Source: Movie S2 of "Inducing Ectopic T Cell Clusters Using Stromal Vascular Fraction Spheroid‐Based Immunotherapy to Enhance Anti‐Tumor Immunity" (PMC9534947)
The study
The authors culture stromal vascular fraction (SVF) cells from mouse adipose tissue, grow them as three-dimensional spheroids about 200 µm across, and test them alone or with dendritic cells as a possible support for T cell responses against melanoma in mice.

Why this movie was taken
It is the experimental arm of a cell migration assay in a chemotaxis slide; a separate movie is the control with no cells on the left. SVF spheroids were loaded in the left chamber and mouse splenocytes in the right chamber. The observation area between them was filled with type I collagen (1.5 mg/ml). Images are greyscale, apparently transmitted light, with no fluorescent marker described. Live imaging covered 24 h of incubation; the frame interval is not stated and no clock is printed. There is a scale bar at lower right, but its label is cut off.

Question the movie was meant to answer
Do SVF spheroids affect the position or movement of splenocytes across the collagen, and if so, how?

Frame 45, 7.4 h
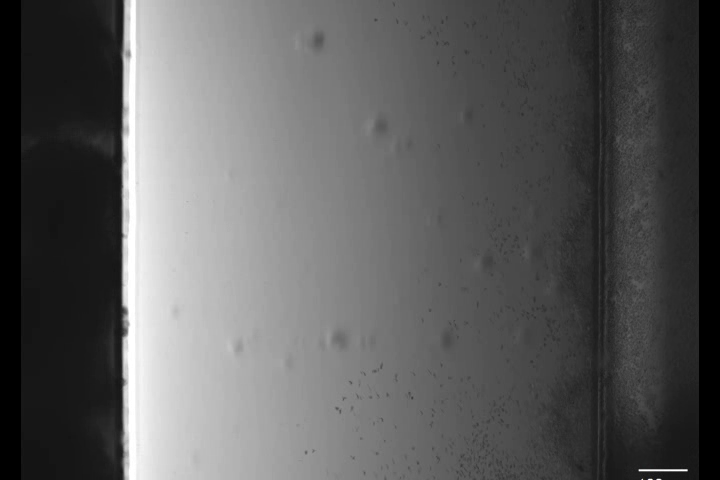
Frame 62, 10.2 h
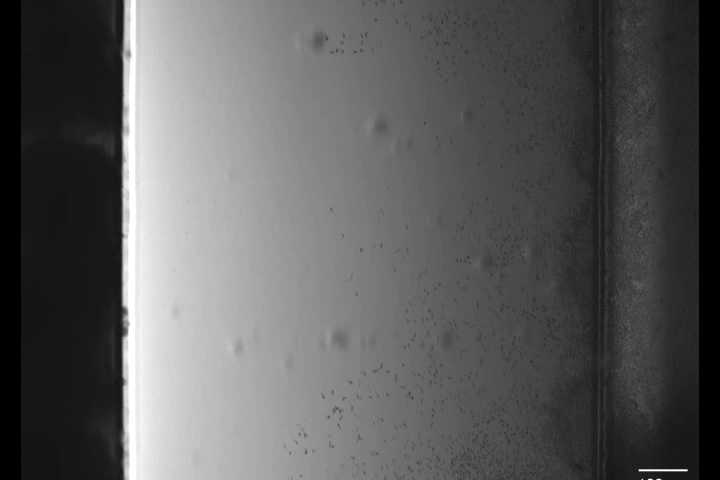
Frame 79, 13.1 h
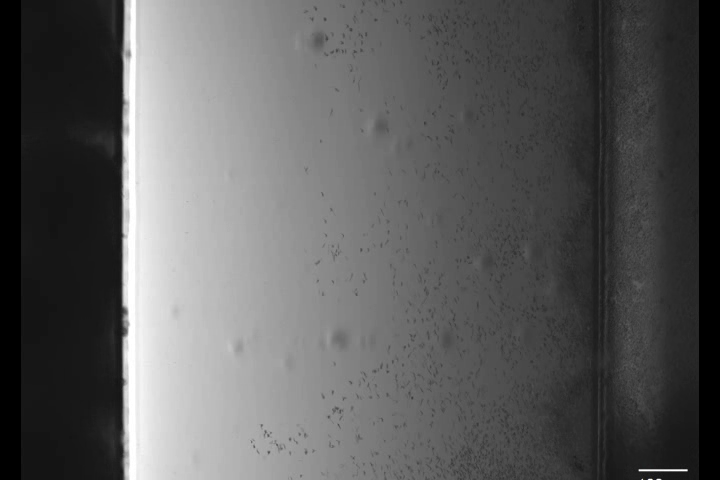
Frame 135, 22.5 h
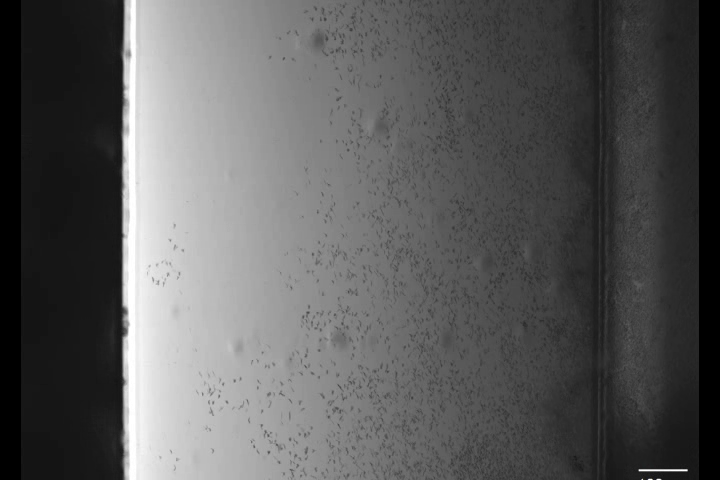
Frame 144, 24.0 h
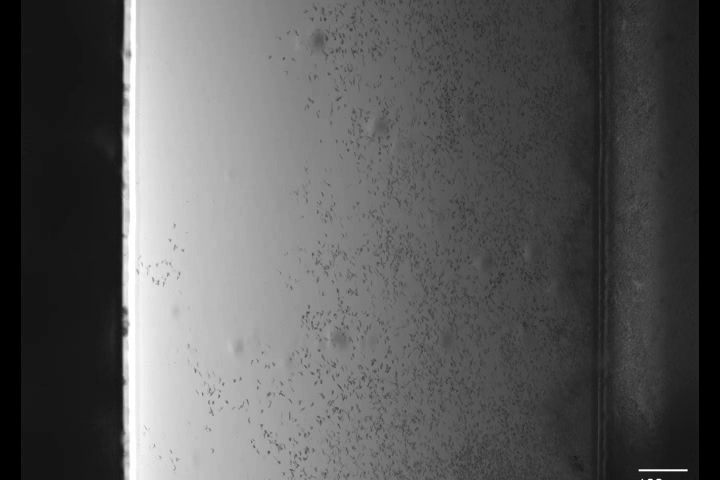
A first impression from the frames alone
The bulk splenocyte frontier seems to stall near 60% of the gel for more than half the assay. Seen: by about 10-11 h the outermost marks in the upper, middle and lower gel lie near the same distance from the splenocyte border. From then to 24 h the gel behind this line fills densely. In the upper and middle gel the edge gains little (a few marks to about two-thirds at 18 h), while the lowest gel breaks through. Inference: undirected walkers from a maintained source should keep spreading, roughly with the square root of time, and a strong attractant should pull them on. A stall could mean a local change in the gel, loss of guidance by receptor desensitisation, or turning back at high ligand. Established elsewhere: high CXCL12 can repel T cells. Too few leading cells could also produce an apparent stall by chance.

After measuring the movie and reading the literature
Stalled immune-cell front: mostly footprints of few cells
The movie keeps nearly every dark mark ever made, so the line where spleen cells seem to stop at about 60% of the gel begins as the retained footprints of the one or two early cells visible there at a time, and ordinary random wandering from there is enough to explain why that line hardly moves later.

First, what cannot be settled: there is one experimental movie, no repeat, no receptor block and no image of the collagen, so the cause of any slowing is untested. My null test also has low power and would miss a partial stall.

The spleen cells were said to reach about 60% of the gel by 10-11 h and then stall, except low down. This movie is not an ordinary time-lapse. Gel pixels darken by thousands but after the first interval none brightens by more than 10 grey levels. The control does the same, apart from 4 pixels, and ends on a black frame. Both are best read as running minimum projections, in which cells leave lasting footprints. The Methods do not mention this, so it is inferred from pixels.

I measured only new marks, which show where cells are at each time. Inserted marks were recovered at 92-100%; the control gave 360 events against 3945.

The observation is partly right. The upper 90th percentile stays at 53-57% from 9 to 24 h; the middle gains about 8 points and the lower 17, with leaders to 97-99%. Behind it the bulk keeps coming: new marks at 50-60% rise from 0.7 to 8.6 per frame, though the whole-gel contour slows after 11 h.

The early line was drawn by few cells. Until about 13 h, 92 of 93 strip-frames show at most two new marks beyond 55%. Later more cells join, 1.3 to 4.5 per frame by strip, so 'few cells' applies to the early line only.

Must undirected walkers keep pushing on? Started from the 10.7 h positions with the measured steps, they end with 90th percentiles of 57, 59 and 65%, against 55.5, 61.8 and 70.6% observed. No stop is needed. The ranges are wide, and the raw linked drift of 1.9 px per frame, if real and lasting, would have carried the front to 81-88%; about 0.87 of it is a linking bias. Links cross 60% 15 times outward, 14 inward.

The live remainder is early: cells arrive faster than a random walk from the border predicts, and drift at 30-55% falls from 6.2 to 1.0 px per frame (p=0.048). Fading guidance and a fast early subset both fit.

A place-specific loss of direction was shown properly in this kind of slide for CXCL12 (PMC7887594). The source paper shows only images at three times in Figure 3f. The useful result is a caution: densities in these movies show cumulative visits, and Figure 3f may too.

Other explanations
1. Early guidance, or a fast early subset, then near-random motion (about 15% as a true loss of guidance; overlaps the main reading). For: drift at 30-55% of the gel falls 6.2, 3.0, 1.65, 1.0 px/frame (n=20, 56, 151, 175 links); before vs after 10 h p=0.048; simulated bias does not fall so. Against: borderline, links not independent, several bins examined; a fast subset looks the same.
2. A fixed place where guidance is lost or reversed (about 7%). For: drift at 55-70% before 10 h 0.42 +/- 1.71 (n=25); upper strip -3.45 +/- 2.26 (n=7) and -3.05 +/- 3.32 (n=13). Against: none differs from zero; crossings balanced (15 vs 14); after 16.7 h cells at 70-100% drift +2.26 +/- 1.27 (n=66); middle and lower cells pass 85%. No ligand or receptor test exists.
3. Local collagen change (about 3%): no matrix image. Step size at 55-70% (rms dx 7-12 px) is similar to 45-55% (8-15 px); slightly smaller in some bins, not tested formally.
4. Poorer detection in bright gel: refuted by spike-in and by larger drops there (about 20 grey levels vs 4-7).

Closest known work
PMC7887594 (opened), nearest: in a mu-slide, Jurkat T cells moved toward CXCL12-overexpressing tumour cells, lost direction 'when the cells reached a certain point' and accumulated in front of them (zone about 200 um away), with CXCR4 loss shown. Same: a cell source and an apparent stop short of it. Differs: tracked, ligand and receptor tested; here the stop is leaky and unexplained by any test. What is left as new: only the caution about the cumulative display and the possible early-fast, late-random sequence.
PMC8033042 (opened): human T cells in a CCL19 gradient make a biased random walk, mainly chemokinetic; gradient lasts hours. Same motion type; under agarose.
PMC9234131 (opened): CCL21 in collagen in Ibidi slides is steep (half-distance 128 um) and quasi-stable from 3 to 5 h; dendritic cells, not followed to 24 h.
PMC10562802 (opened): naive human T cells chemotax long distances to CCL21 in microfluidic devices.
Not opened: PMC3064588, PMC4732661.

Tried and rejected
Detection loss in bright gel and drift: rejected. Inward turning at 60%: 15 out, 14 in. First simulation, from an empty gel: chance of a strip gaining <=3% is 3-16%, of at least one of three 8-39%, but it misses the early arrival, so I replaced it with one started from the observed 10.7 h positions. Raw mean drift 1.88 px/frame is partly a linking bias of 0.87. My earlier wording 'a handful of cells' was narrowed to before about 13 h, because after 16.7 h 59 upper, 106 middle and 197 lower marks lie beyond 55%. Isolated far detections at threshold 3 (82-83%) vanish in the threshold-4 upper strip and were treated as noise. Cannot be run: repeats with graded spheroids, CCR7 or CXCR4 block, collagen imaging. Searches 15, 16, 21-23, 25, 26 gave no closer match.

